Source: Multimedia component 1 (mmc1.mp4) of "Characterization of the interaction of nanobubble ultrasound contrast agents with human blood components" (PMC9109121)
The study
The authors add lipid-shelled, C3F8 gas-filled nanobubbles (about 275 nm across), an ultrasound contrast agent, to fresh human whole blood or its separated components, and examine their ultrasound signal over time and where they are under the microscope.

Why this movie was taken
To watch unfixed nanobubbles and blood cells live. Whole blood mixed with nanobubbles lies on a glass slide under a cover slip, filmed within about 30 min at 63x on an inverted microscope. It is a single greyscale brightfield view, with no fluorescence shown. The large round ring-like objects are red blood cells; the plane of focus is set on the nanobubbles, the small dots, so the cells are out of focus. The video covers about 4 s. No scale bar or clock is visible in the frames seen. The black strip, darker top band and 'EaseUS Video Editor' logo come from editing software.

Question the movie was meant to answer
How do the nanobubbles and the red blood cells each behave over a few seconds in unfixed whole blood?

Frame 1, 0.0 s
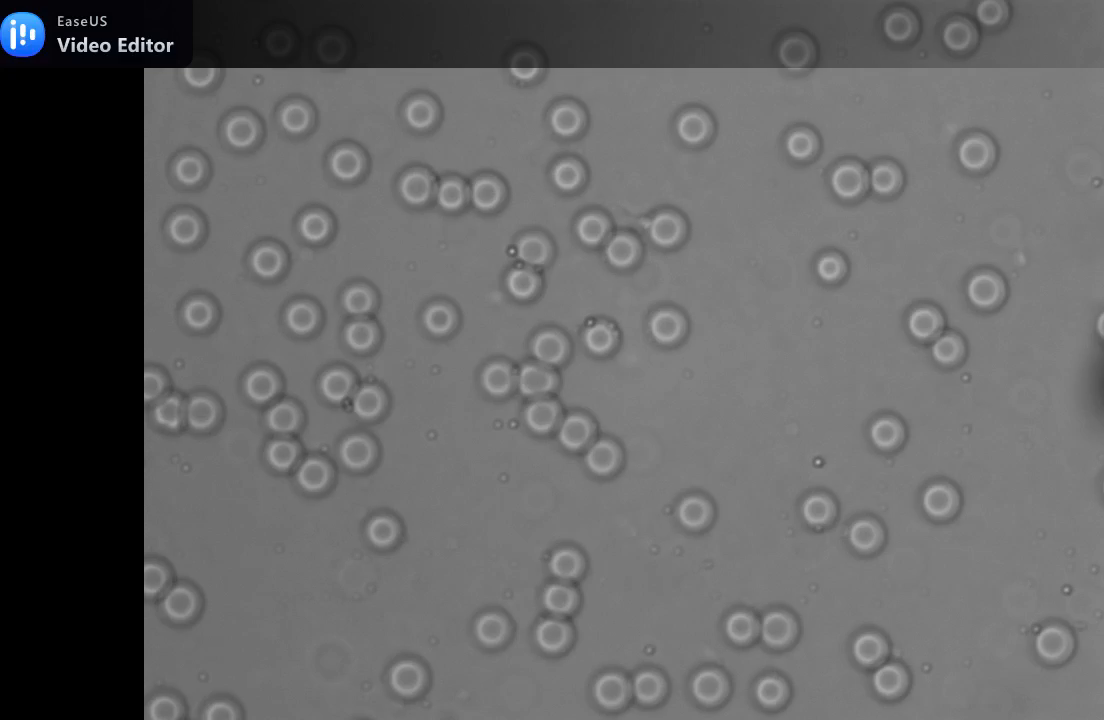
This is unfixed human blood, in which red cells share plasma with lipid-shelled, C3F8-filled nanobubbles. Red cells are flexible, nucleus-free biconcave discs that have no means of propelling themselves. In plasma, bridging proteins such as fibrinogen can draw them together (PMC9763627), and because they are denser than plasma, they settle. The nanobubbles are buoyant, and at about 275 nm they are small enough for thermal collisions to jostle them visibly. They are too small to be resolved, but their gas cores scatter light strongly enough to show as dots. The movie asks whether the bubbles move freely or stay with the cells, and whether the cells move too.

Most red cells now lie singly, with others touching in pairs and short chains. They meet mostly edge to edge rather than in the face-to-face stacks of classic rouleaux. The wide spacing suggests that the added bubble suspension or a thin film has diluted the blood. Most outlines are smooth and round with no obvious spiking, but one cell squeezed between neighbours in the central chain is angular, as is one in the group at the edge of the field; contact with neighbours probably deforms them. Many dots lie free in the plasma, while several sit at red-cell rims, including a few around one cell beside the central chain. One frame cannot separate attachment from chance overlap, and some dots may be larger bubbles, platelets or other plasma particles.

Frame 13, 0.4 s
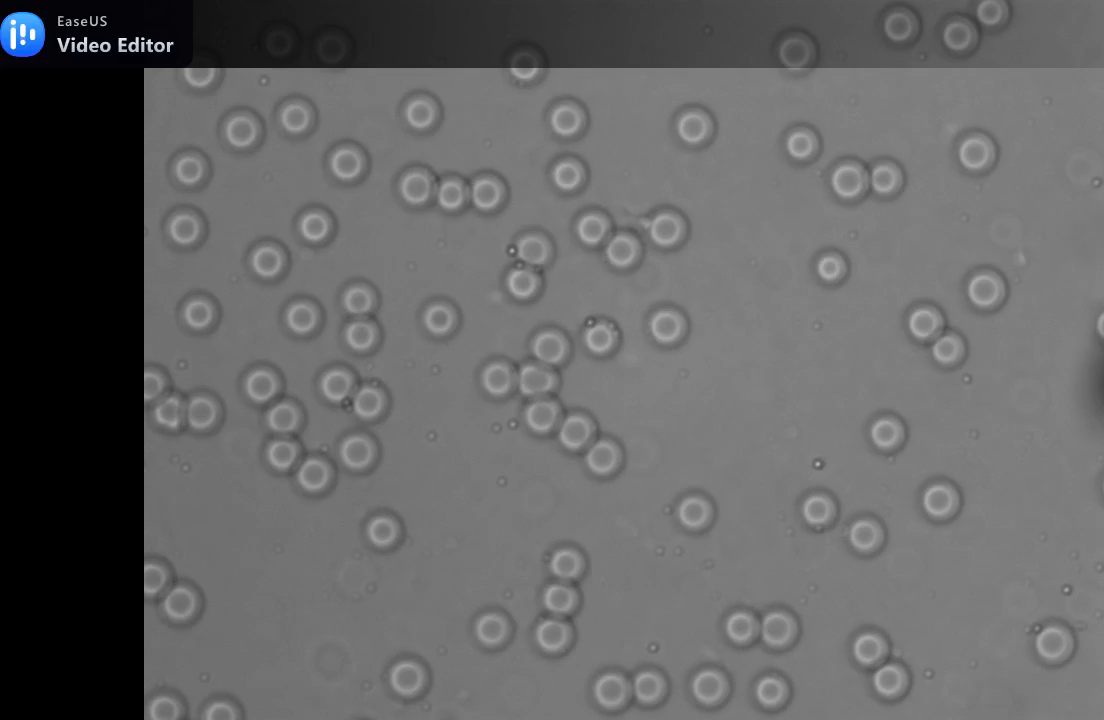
The free nanobubbles are being jostled by thermal collisions, while the red cells stay put. Free dots in the plasma typically shift by about half a micrometre and a few by 1-1.5 µm, if the cells are about 7.5 µm across. They go in differing directions, and some have not moved. Steps this small are of the order that diffusion predicts for a 275 nm sphere; the opening image is held until now, so the true interval may be nearer 0.2 s. The red cells hold their positions, so stage drift cannot explain the shifts, though a weak plasma current could add to them.

Single cells, pairs and chains all keep their spacing and outlines. A cell this large should diffuse well under a micrometre in this time, and most have probably also settled against the glass.

The dots at red-cell rims, including those around the cell beside the central chain, stay with their cells. This fits adhesion or hindered diffusion near the membrane, but some dots in open plasma are just as still, so binding is not yet shown.

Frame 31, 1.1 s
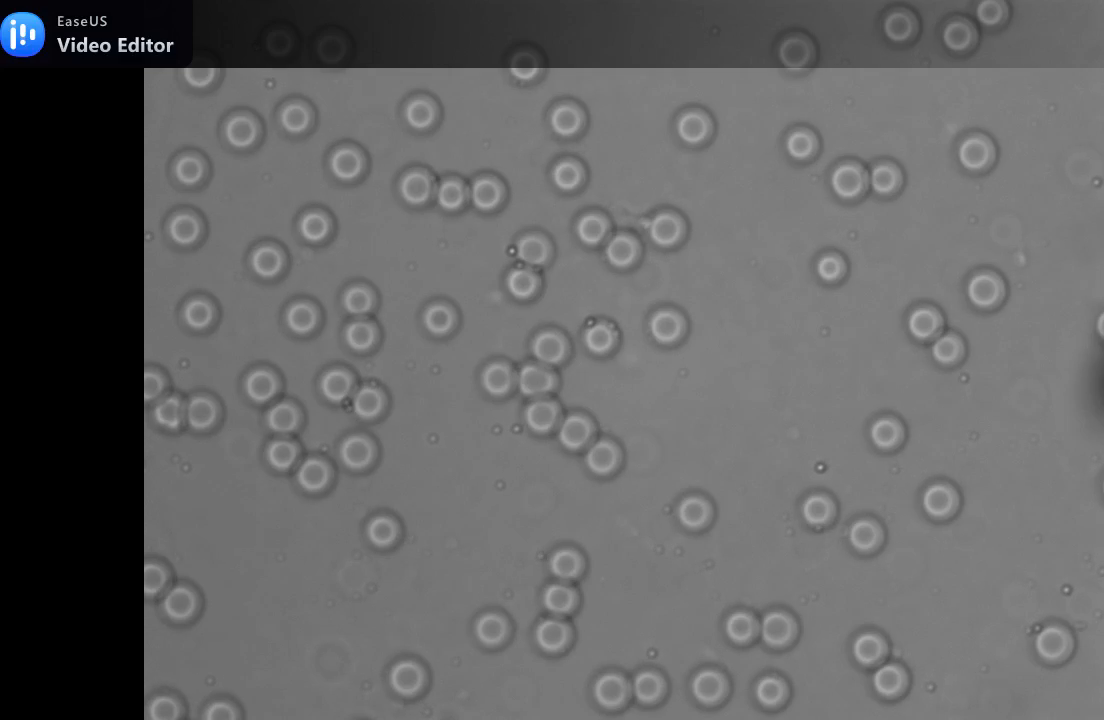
The free nanobubbles keep jostling, and a slow plasma current now shows beneath their thermal motion. Over 0.7 s a typical free dot moves about 1 µm, and about two thirds advance in a common direction, by roughly 0.6 µm on average. The faint one in the gap below the small single red cell makes a net shift of about 2 µm in small steps along that direction, so current and diffusion probably both carry it. The scatter about the shared motion is the thermal part.

A few dots in open plasma do not move at all, such as the dark one near the isolated red cell at the lower edge of the group. They are probably particles or bubbles held against the glass, which a current in the plasma would leave behind.

The red cells keep their positions, contacts and outlines, with no new aggregation or shape change. The dots at the rim of the cell beside the central chain, and at the upper touching pair, also hold their places. Staying put while fluid moves past strengthens the case for adhesion or confinement, without showing which.

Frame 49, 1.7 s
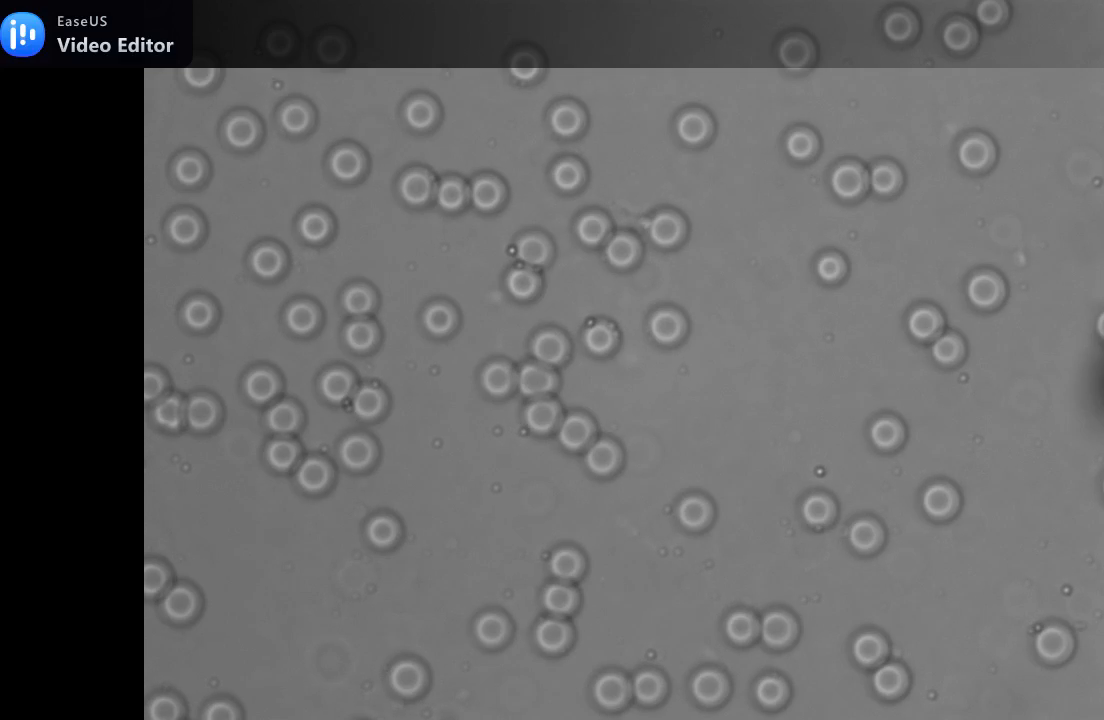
A free nanobubble has wandered close to a red cell. In the central chain, the dot nearest the cell at the bend moves toward that cell in small successive steps, roughly 1.6 µm in all, and now overlaps its dark rim. That rim is a defocus halo, and the bubble still lies about 1 µm outside the cell's estimated edge, so contact is not shown. Much of the field's plasma is drifting the same way, by about 0.7 µm in this interval, so current plus diffusion can account for the approach even though its close neighbour barely moves. No attraction by the cell is needed. Whether the bubble lingers or leaves will be more telling than its arrival.

Elsewhere, four in five free dots advance along the shared direction, each with its own random scatter. The dots around the cell beside the chain and at the upper touching pair keep their places against this flow, so their retention now spans about 1.7 s. Another dot stays near one cell of a touching pair, beside the chain, but shifts slightly along its rim, so proximity alone is not attachment. The red cells show no new contacts, separation or deformation, including the cell the bubble approached.

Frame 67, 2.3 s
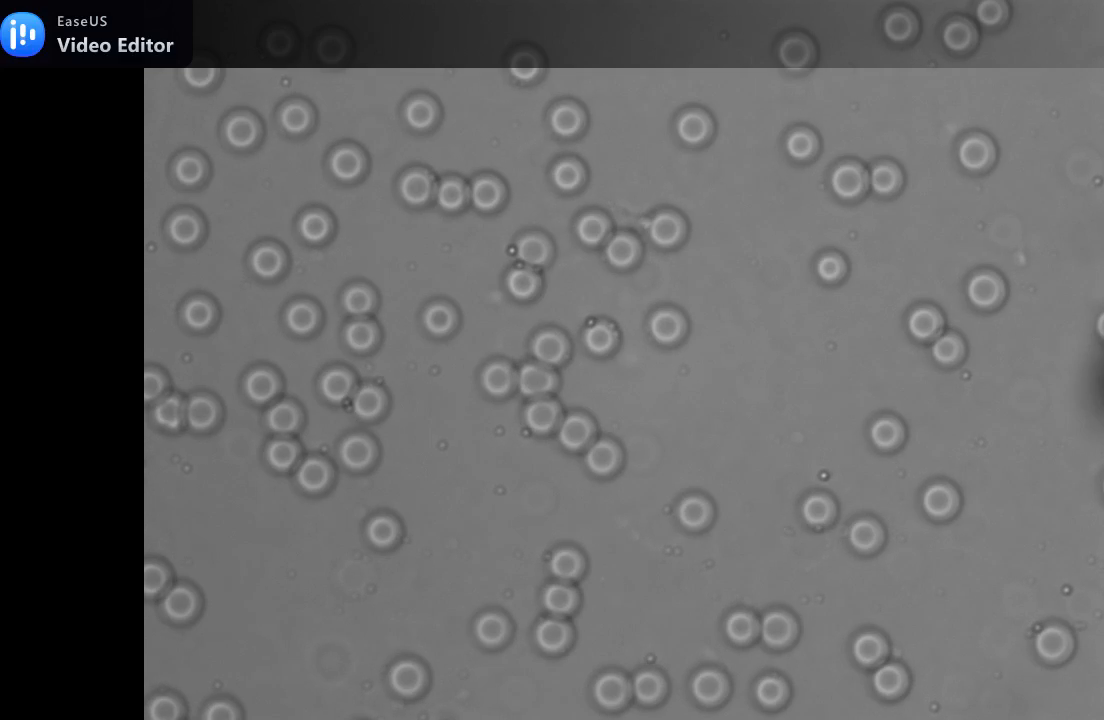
The nanobubble that came up to the cell at the bend of the central chain is still close beside it. It shifts by about 0.5 µm over 0.6 s, slightly nearer the cell, while its neighbour in the plasma moves by a similar small amount the same way. Its step is no smaller than that neighbour's, so slowing near the membrane or weak sticking need not be invoked, and lingering does not show binding.

Free bubbles elsewhere keep diffusing on top of the plasma current: one beside the lower-right touching pair moves about 2.5 µm and the one in the gap below the small single red cell about 2 µm, both broadly along the direction that most free dots share. The average advance is again about 0.7 µm.

The dots around the cell beside the chain and at the upper touching pair remain in place, extending their retention to about 2.3 s. They hold position while free bubbles pass, which points to attachment or confinement. Red cells keep their contacts and outlines, with no visible aggregation or damage in the bubbles' presence.

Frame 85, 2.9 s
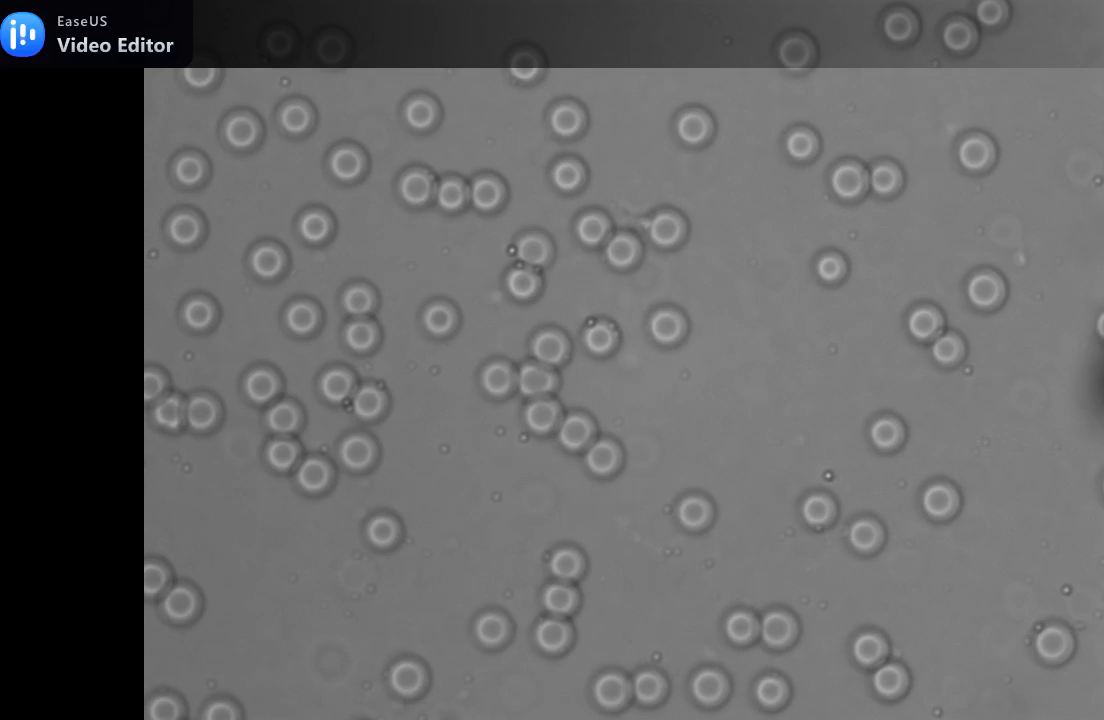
The nanobubble that wandered up to the cell at the bend of the central chain is now moving away, so any hold there was brief or weak. In small steps over 0.6 s it shifts about 1 µm, opening a narrow plasma gap. Its path runs partly across the plasma current and partly with it, while its neighbour barely moves, so diffusion with some help from the current explains the departure. This approach needs no binding.

A second encounter goes differently. A faint bubble beside the isolated lower-right red cell, close to its rim, slides about 1.7 µm along the cell's edge in the general direction of the flow, staying about the same distance from the cell, while the darker dot at that rim does not follow. It is near the cell but not fixed to it. The bubble beside the right-hand touching pair moves about 1 µm, partly toward its cell.

By contrast, dots around the cell beside the chain and at the upper touching pair remain in place, now for about 2.9 s. They are probably held or confined, so passing encounters and longer retention coexist. Red cells keep their positions, contacts and outlines.

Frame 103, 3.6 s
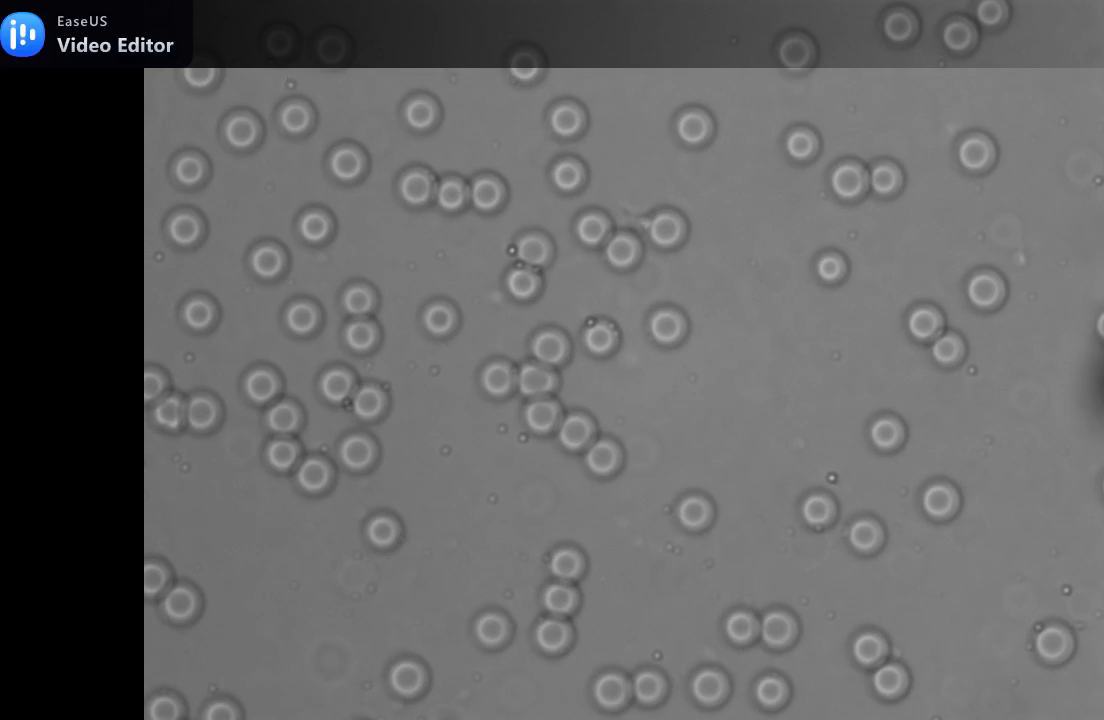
The free nanobubbles keep mixing through the plasma by thermal motion while a slow current carries most of them along. Three quarters of the free dots advance in the shared direction, on average by about 0.7 µm, including the dark one above the lower-right single cell and the one beside the right-hand touching pair, which now moves away from its cell. Diffusion still overrides the current for some: a faint bubble in the plasma near the lower-right cell goes nearly 2 µm against it. Other dots stay still and are probably stuck.

The nanobubble that left the bend of the central chain has a net shift of less than half a micrometre and stays apart from the cell, so nothing suggests capture. The faint bubble at the isolated lower-right cell slides about another micrometre along the rim, still near the membrane but not fixed to it.

The dots around the cell beside the chain and at the upper touching pair stay put, now for about 3.6 s. Stillness in moving fluid favours holding at the membrane or nearby glass over free diffusion, though brightfield cannot identify the bond or confirm every dot as a nanobubble. The red cells still keep their contacts and outlines.

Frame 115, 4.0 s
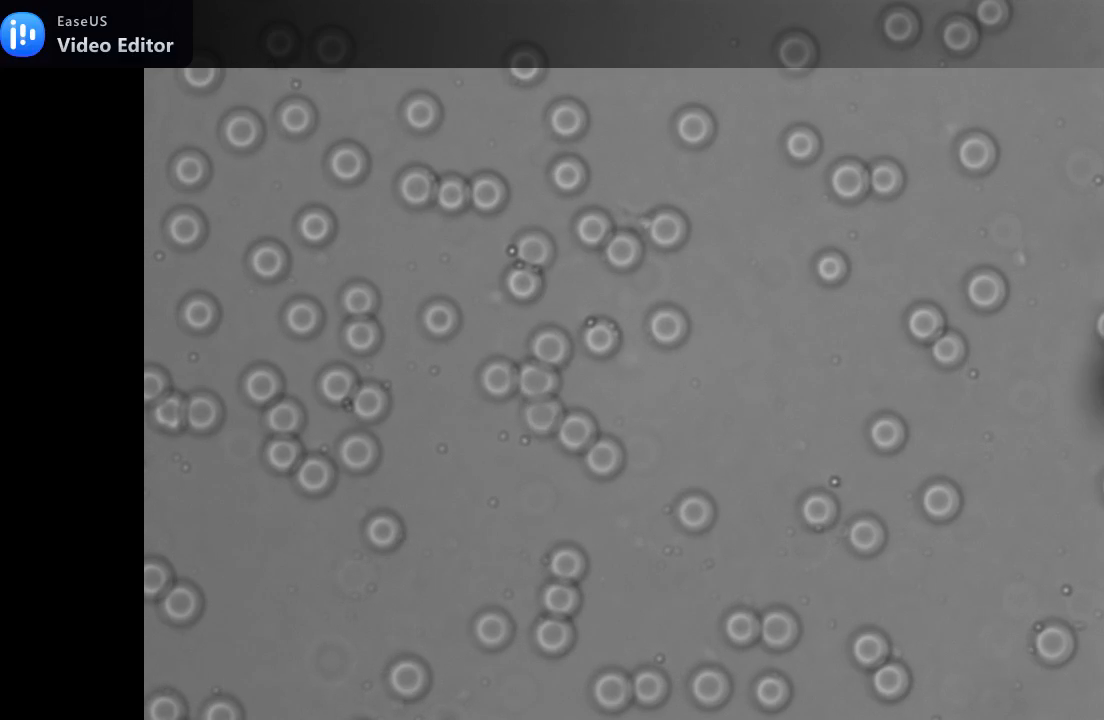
A red cell at the bend of the central chain suddenly loses optical contrast, the first clear change in a cell. Its bright ring and dark halo were steady until 3.6 s, then weaken together to about three quarters by 3.8 s and under two thirds by 4.0 s. The average ring and halo radii stay the same, its position and chain contacts persist, and its rim looks more angular beside its upper neighbour. A pattern that dims without resizing fits a fall in refractive contrast, so the cell is probably losing haemoglobin, the start of lysis. In other work, electroporated red cells eject haemoglobin in jets over a few hundred milliseconds (PMC10097772). No such jet is visible here, and tilting or deformation could contribute. Tilting or a height change alone should distort or resize the rings more. Its already angular upper neighbour changes only slightly, and other cells stay unchanged, so this is not a focus shift.

The nanobubble that earlier left this cell moves about 0.7 µm and remains about 2.5 µm beyond the cell's estimated edge, so nothing shows it caused the change. Its plasma neighbour moves about 1.5 µm and the dark bubble above the lower-right single cell about 1 µm, both with the current.

Dots around the cell beside the chain and at the upper touching pair remain in place to 4.0 s, so mobile and retained populations coexist.

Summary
Diluted human red cells share plasma with free nanobubbles that are jostled by thermal collisions and carried by a slow current. From 0.0 to 4.0 s, free dots wander in small, irregular steps, and nearly all end up displaced in a similar direction, by about 4 µm on average, or roughly 1 µm/s. With that drift removed, they diffuse at about 0.5 µm²/s (taking a red cell as 7.5 µm wide), about half what a free 275 nm sphere should do in plasma; the visible dots may be larger than average or slowed by nearby surfaces. One dot comes close to the cell at the bend of the central chain by 1.7 s, lingers at 2.3 s and has separated by 2.9 s. Another slides along the rim of the isolated lower-right cell between 2.3 and 4.0 s without being fixed to it.

Other dots stay at red-cell rims throughout, notably around the cell beside the central chain and at the upper touching pair. Red cells keep their positions and contacts, probably because they have settled on the glass. The chain cell approached by the bubble abruptly loses about a third of its optical contrast between 3.6 and 4.0 s, most likely through haemoglobin loss.

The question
The movie answers this partly. It clearly shows two behaviours: free nanobubbles diffuse and drift while red cells stay almost stationary (compare 0.0, 1.1, 2.3 and 4.0 s). Most free bubbles are not carried by cells, and one close approach ends in separation (1.7 to 2.9 s). The cells show no new clumping, and all but one keep their appearance; that one probably begins to lyse at about 3.8 s.

A minority of dots remain at cell rims in every frame, without measurable movement while fluid flows past, so adhesion is likely. Brightfield cannot confirm that these are nanobubbles, separate membrane from glass attachment, or show uptake. Four seconds, without a bubble-free control, cannot establish longer-term effects on the cells.

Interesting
1. Several retained dots cluster on one cell while most neighbours have none. That cell's membrane may be unusually adhesive, or the dots may be platelets or debris. I am confident of the persistence, not the cause. Labelled bubbles with platelet and membrane markers, tracked in three dimensions, could test this.

2. The chain cell fades between 3.6 and 4.0 s, its bright ring and dark halo weakening together without changing average radius. This favours haemoglobin loss over tilting or contact deformation, though no escaping haemoglobin is seen. It is one cell of about seventy, and nothing shows that a bubble caused it. A longer recording, absorption imaging at a haemoglobin band and a bubble-free control would test lysis and its cause.

3. Free dots share a drift while some dots in open plasma, such as the dark one near the isolated lower-right cell, do not move at all. Current and glass adhesion therefore probably coexist. I am confident of the drift. Tracking inert beads in a sealed chamber, with coated and uncoated glass, would test both.

